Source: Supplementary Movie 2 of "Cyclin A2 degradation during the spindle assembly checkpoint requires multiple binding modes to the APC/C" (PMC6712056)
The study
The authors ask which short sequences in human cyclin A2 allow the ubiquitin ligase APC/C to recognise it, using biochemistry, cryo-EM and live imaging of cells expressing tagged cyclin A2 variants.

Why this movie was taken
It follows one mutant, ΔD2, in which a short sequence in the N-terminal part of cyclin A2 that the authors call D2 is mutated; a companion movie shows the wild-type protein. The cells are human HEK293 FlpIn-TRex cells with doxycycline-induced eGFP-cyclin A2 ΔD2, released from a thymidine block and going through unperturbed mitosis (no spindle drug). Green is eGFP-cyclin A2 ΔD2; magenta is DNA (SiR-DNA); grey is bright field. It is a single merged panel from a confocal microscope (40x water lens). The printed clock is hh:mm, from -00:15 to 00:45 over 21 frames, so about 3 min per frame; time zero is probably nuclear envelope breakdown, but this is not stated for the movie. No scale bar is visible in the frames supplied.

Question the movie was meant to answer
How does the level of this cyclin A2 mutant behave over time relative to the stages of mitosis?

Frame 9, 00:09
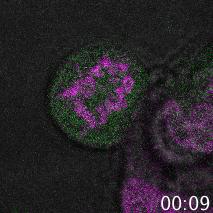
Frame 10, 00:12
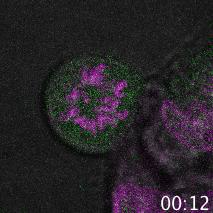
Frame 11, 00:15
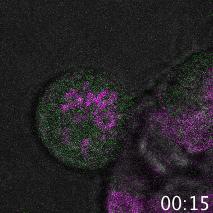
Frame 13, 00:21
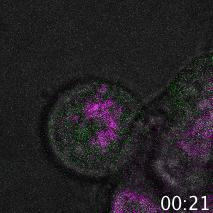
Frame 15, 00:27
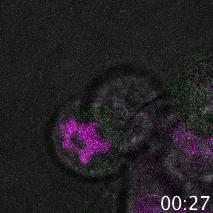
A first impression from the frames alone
Cyclin A2 ΔD2 shows a flat plateau, then a steady proportional fall: a late start rather than slow destruction. The levels in the notes are high to 00:12, then about three quarters, half, a third and a fifth at successive 3-min frames. Each step keeps roughly two thirds of the signal, which resembles a first-order decay switching on near 00:12 with a half-life of about 5 min. If the mutation simply weakened APC/C binding, a shallower decline starting at envelope breakdown might be expected. A plateau followed by brisk decay suggests that D2 mainly sets when recognition begins, for example by outcompeting checkpoint proteins on Cdc20, while other motifs support the later rate. Ongoing induced synthesis could also create a false plateau by balancing slow early loss. This is one cell in one optical section, and the 00:15 point coincides with a cell shift.

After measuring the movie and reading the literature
Mutant cyclin falls late, as its paper reports
In the one mutant cell filmed, the cyclin stays high for about 12 minutes after time zero and then roughly halves every 5 to 11 minutes; the source paper already plots this delay, and its averages over 44 cells do not require a pure late start.

Cyclin A2 normally starts to disappear soon after nuclear envelope breakdown, while the spindle checkpoint still protects cyclin B1. The first reader saw that the ΔD2 mutant stays high and then falls by a near-constant proportion, and read this as a late start, not slow destruction. The movie cannot test that cause: synthesis was not blocked and the checkpoint was not imaged.

The observation holds in the 1 of 1 ΔD2 cell filmed. With chromosomes masked out, cytoplasmic green is 0.87-1.00 of maximum from 3 to 12 min, then 0.74, 0.51, 0.37 and 0.22. The fall starts at about 12.5 min however the region is drawn (12.0-13.5), but the half-life then ranges from 5.1 to 10.7 min. A straight line fits nearly as well as an exponential, and rounding and refocusing make the plateau only approximately flat. Bleaching is not the cause: a Δall cell and interphase neighbours keep their signal.

Both wild-type cells fall earlier (2 of 2; onsets 4.0 and 7.5 min). Their half-lives, 10.7 and 6.6 min, differ from each other, and the mutant's range overlaps both, so it is not demonstrably slower or faster. A plateau also appears in the single ΔKD1A cell, which keeps D2, and in that mutant's mean curve. Delay is therefore not specific to losing D2.

The source paper reports the main point. It compares this very cell with wild type and calls degradation slightly delayed, states that D2 loss gives the longest delay among single mutants, and tests rate separately, finding no significant difference in unperturbed mitosis (P=0.3594).

The population does not require a pure onset effect. From Fig. 1h read by eye, slowing the wild-type curve 1.40-fold reproduces the ΔD2 mean better (rms 1.9) than shifting it by 5.25 min (rms 4.2). Shifting with scattered starts also works (rms 1.5), with one more parameter. Under sustained checkpoint arrest the mutant falls early, more slowly, and stalls at about a third. Ubiquitination in vitro is reduced with and without checkpoint proteins.

My inference is that D2 loss weakens recognition, which shows mainly as delay, while the other motifs can support brisk loss later. The competition idea is close to the paper's own model and is untested by this movie. An onset fit of every cell, with synthesis blocked, would settle the remaining question; what is left here is a modest reanalysis of a published delay.

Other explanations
Several can act together, so these do not sum to 100%.
1. Slower destruction throughout, from NEBD. For: time-stretch fit of the mean, Fig. 1i, reduced ubiquitination. Against: in this cell a plateau to +12 and then a fall no slower than wild type. Contributes: 65%.
2. Continuing synthesis makes a false plateau. For: doxycycline was kept through thymidine release; Δall signal rises from 10.7 to 14.6 over +3 to +24. Against: Δall does not rise further from +21 to +66 min, and wild type in the same system starts falling by 7.5 min. Contributes materially: 20%; untested.
3. Rounding and focus shape the plateau. For: teardrop to round over 0 to +9 min. Against: the +12 to +24 fall happens in an already round cell. Material effect on plateau shape: 25%; cannot by itself explain the fall.
4. Checkpoint release near +12 min switches loss on. For: division is visible by +27 min. Against: chromosomes are not yet aligned at +12, and ΔD2 falls under arrest too. 20%; untested.
5. This cell is sharper than typical. For: wide s.d. and per-cell spread; wild-type half-lives differ, 10.7 and 6.6. Against: delay agrees in direction with the 44-cell mean. 70%.
6. Photobleaching: rejected.

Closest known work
Nearest: PMC6712056 (source, opened). Same cell, same delay, separate rate test. Left as new: only an onset-and-decay fit to one published cell, which is not a new biological result.
PMC7271329 (opened, passages): same eGFP-cyclin A2 line and imaging; UbcH10 depletion mildly delays cyclin A2 loss; different perturbation, no ΔD2.
PMC9289945 (review, opened, passages): summarises D1/D2 binding from the source and relates affinity to rate and/or timing; no new ΔD2 kinetics.
PMC4400591 and PMC5179498: seen in searches only, not opened. Classic cyclin A timing papers were not returned; the source cites earlier work that deleting the canonical D box changed neither timing nor rate.

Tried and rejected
Bleaching as cause: rejected with Δall and neighbours. Pure shift of the wild-type mean: poorer than slowing. First-order form: not separable from a straight line. Claim that the mutant decays faster than wild type: dropped, because ROI changes widen its half-life to 5.1-10.7 min. Fixed neighbour boxes: discarded, cells moved out. Movie 1 neighbour percentile: unusable, cell enters and leaves. Pre-zero normalisation: discarded, circle over nucleus. Logistic fits: poor in the main cell, meaningless in Movie 1. Anaphase points from +27 min: excluded for overlap and few pixels. Duplicate frames were not tested formally; frames look distinct. Not possible here: synthesis block, z-stacks, per-cell source data.

